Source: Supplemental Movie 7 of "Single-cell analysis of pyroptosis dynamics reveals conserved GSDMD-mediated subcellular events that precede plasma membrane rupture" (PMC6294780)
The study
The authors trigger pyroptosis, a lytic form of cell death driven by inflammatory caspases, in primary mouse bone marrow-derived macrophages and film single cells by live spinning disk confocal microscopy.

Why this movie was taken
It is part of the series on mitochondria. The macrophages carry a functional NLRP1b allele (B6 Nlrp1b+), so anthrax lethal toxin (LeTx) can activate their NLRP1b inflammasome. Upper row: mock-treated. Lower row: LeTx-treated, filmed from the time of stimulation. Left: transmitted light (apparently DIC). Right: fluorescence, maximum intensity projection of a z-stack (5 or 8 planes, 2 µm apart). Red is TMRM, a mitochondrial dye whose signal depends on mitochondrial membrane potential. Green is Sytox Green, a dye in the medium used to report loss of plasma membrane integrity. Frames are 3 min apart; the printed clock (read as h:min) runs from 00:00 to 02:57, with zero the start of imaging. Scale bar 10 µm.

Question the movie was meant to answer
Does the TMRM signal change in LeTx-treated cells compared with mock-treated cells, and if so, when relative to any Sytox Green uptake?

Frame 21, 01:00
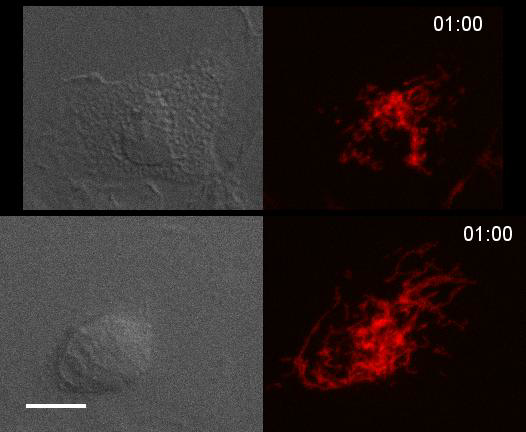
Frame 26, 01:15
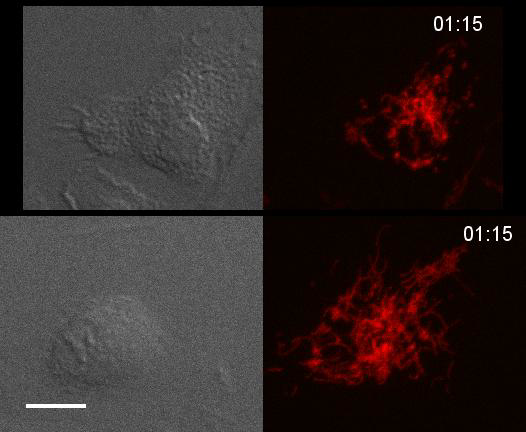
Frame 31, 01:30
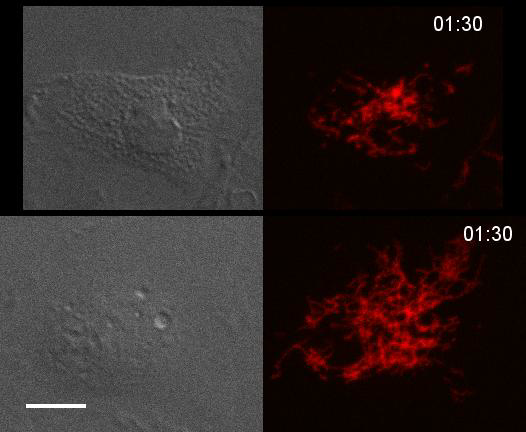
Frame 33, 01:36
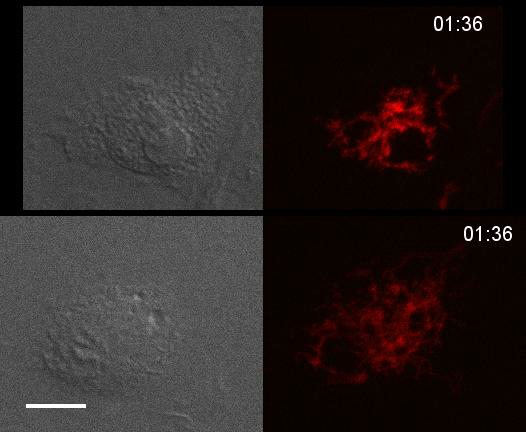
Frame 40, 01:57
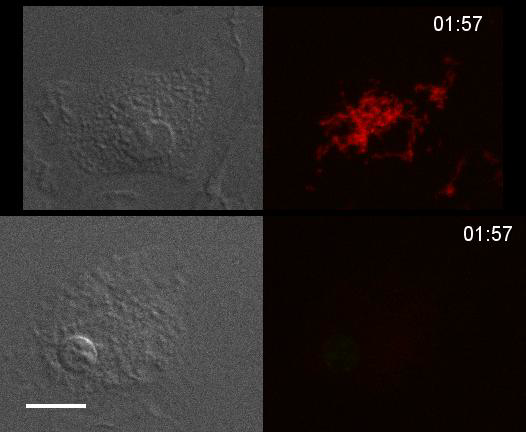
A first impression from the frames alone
Mitochondrial TMRM is lost before Sytox Green is detectable in the nucleus. Seen: TMRM is bright at 01:33, about half at 01:36 and a faint haze by 01:39. Sytox Green is doubtful at 01:42 and faint but clear at 01:45. The mock-treated cell keeps TMRM throughout. Known: Sytox Green needs membrane lesions that pass the dye, while ions pass smaller or fewer pores. Inference: a mitochondrial or ionic failure comes before dye-detectable permeabilisation. The order does not show whether mitochondria fail independently of the first gasdermin D pores. The lag after near-complete loss is only one or two frames.

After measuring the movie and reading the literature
Mitochondria lose charge before dye enters nucleus
In one mouse macrophage dying by pyroptosis the mitochondrial charge signal collapses a few minutes before a DNA dye can be seen in the nucleus, which the source paper itself reports and plots, although about a third of its plotted cells do not follow that order fully.

First, what is untested. No movie images ions, TMRM and dye in the same cell, and the gasdermin D knockout was tested with LPS rather than lethal toxin. Cause is therefore inferred throughout.

What is seen concerns one lethal-toxin-treated macrophage. Its mitochondria hold TMRM for an hour and a half. The signal is then 0.86 of its pre-death level at 01:33, 0.41 at 01:36 and 0.02 at 01:39. The single mock cell stays level, so bleaching does not explain it. Nuclear green is at baseline at 01:36 and 01:39, marginal at 01:42 and clear at 01:45. The first reader's account is accurate.

The lead is short. The Sytox rise extrapolates back to 98-102 min, about when TMRM is completely gone. The start of the TMRM fall precedes dye entry; its completion may not. Transmitted-light texture jumps in the same interval, so the whole cell changes then.

Other movies give a mixed count. Wild-type LPS-treated Movie 19 shows the order clearly: an 18 min decline with green flat. FlaTox Movie 8 does not resolve it, because green is already marginal in the first frame without TMRM. The gasdermin D-deficient cell in Movie 19 loses neither. Mitotracker breaks up one frame before green in Movie 6.

The source paper says all this already. Its text puts depolarisation about 18-21 min before rupture and cites this movie; Fig. 3c plots it for 28 cells. The single-cell plot is less uniform: by my reading about 19 of 28 cells have collapsed by first Sytox positivity, while about 9 still keep over 40%, and about 3 of those collapse afterwards. Hence the order is common, not universal.

I favour gasdermin D-dependent ion entry before visible dye entry, at 55%. Calcium rises before propidium iodide on average, and 29 knockout cells stay Sytox-negative. Detection lag is the strongest rival at 25%, since PMC5682879 saw TMRM begin to fall within a minute of Sytox Blue influx. Direct attack on mitochondria remains possible; Bcl2 overexpression barely changes the decay, which speaks only against Bax/Bak.

The finding is real, restates the paper and leaves nothing substantial as new.

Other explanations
1. Detection lag: dye-passing lesions and depolarisation begin nearly together and nuclear Sytox takes minutes to reach threshold. About 25%. For: extrapolation to 98-102 min, Movie 8, PMC5682879. Against: TMRM is at 0.41 at 96 min with green at baseline; Movie 19 WT declines for 18 min with green flat; a few cells in Suppl. Fig. 3a collapse 18-40 min before Sytox.
2. Direct gasdermin (or caspase/Bid) attack on mitochondria before the plasma membrane. About 15%. For: gasdermins permeabilise mitochondria (PMC6459836, abstract only); BID is cleaved (Suppl. Fig. 4a). Against: Bcl2 overexpression leaves TMRM decay almost unchanged (Suppl. Fig. 4e), which argues against Bax/Bak but not against gasdermin. Untested by the movie.
3. TMRM falls because the plasma membrane depolarises or dye leaks out, mitochondria being secondary. About 4% as sole cause, a likely contributor. Nernstian TMRM is established knowledge. Against: Mitotracker network also breaks up before Sytox.
4. Bleaching, focus or display artefact. About 1%: mock flat, cell still in view in DIC.

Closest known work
PMC6294780 (source; opened text passages, figures, supplement): same finding, from this movie. Nothing of the claim is left as new.
PMC5682879 (opened, passages), nearest independent paper: BMMs given RodTox (NLRC4); TMRM starts to fall within one minute of Sytox Blue influx, not ahead of it; GSDMD-/- cells lose neither. Same coupling to GSDMD permeability; order, dye and stimulus differ.
PMC9943860 (opened, passages): in THP-1 cells with a GSDMA/D chimera, Mitosox rises before PI in a plate reader; different gasdermin and readout.
PMC4474338 (opened, passages; commentary): lethal toxin causes ATP depletion and permeability transition followed by death in susceptible macrophages; no single-cell dye order.
PMC6459836 (not opened, abstract): gasdermin pores permeabilise mitochondria.
PMC6362307 (opened; no match for mitochondrial terms).

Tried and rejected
Bleaching or lamp drop: mock flat. Frozen frames: none. Masking of green by red: video compression disturbs weak green under bright red, but red in the nucleus is only about 15 at 01:36-01:39 and green is at baseline there; a very faint signal could still be hidden. Positive control: the same measure sees the later green rise here and in Movies 6, 8 and WT Movie 19. Withdrawn from the first draft: 'same order in 2 of 2 movies' (Movie 8 is unresolved), 'several' exceptions (now counted, about 9 of 28), and the 70% weight on the ionic cause. Lysotracker also dims before Sytox in Movie 9, so the late collapse is not specific to mitochondria.

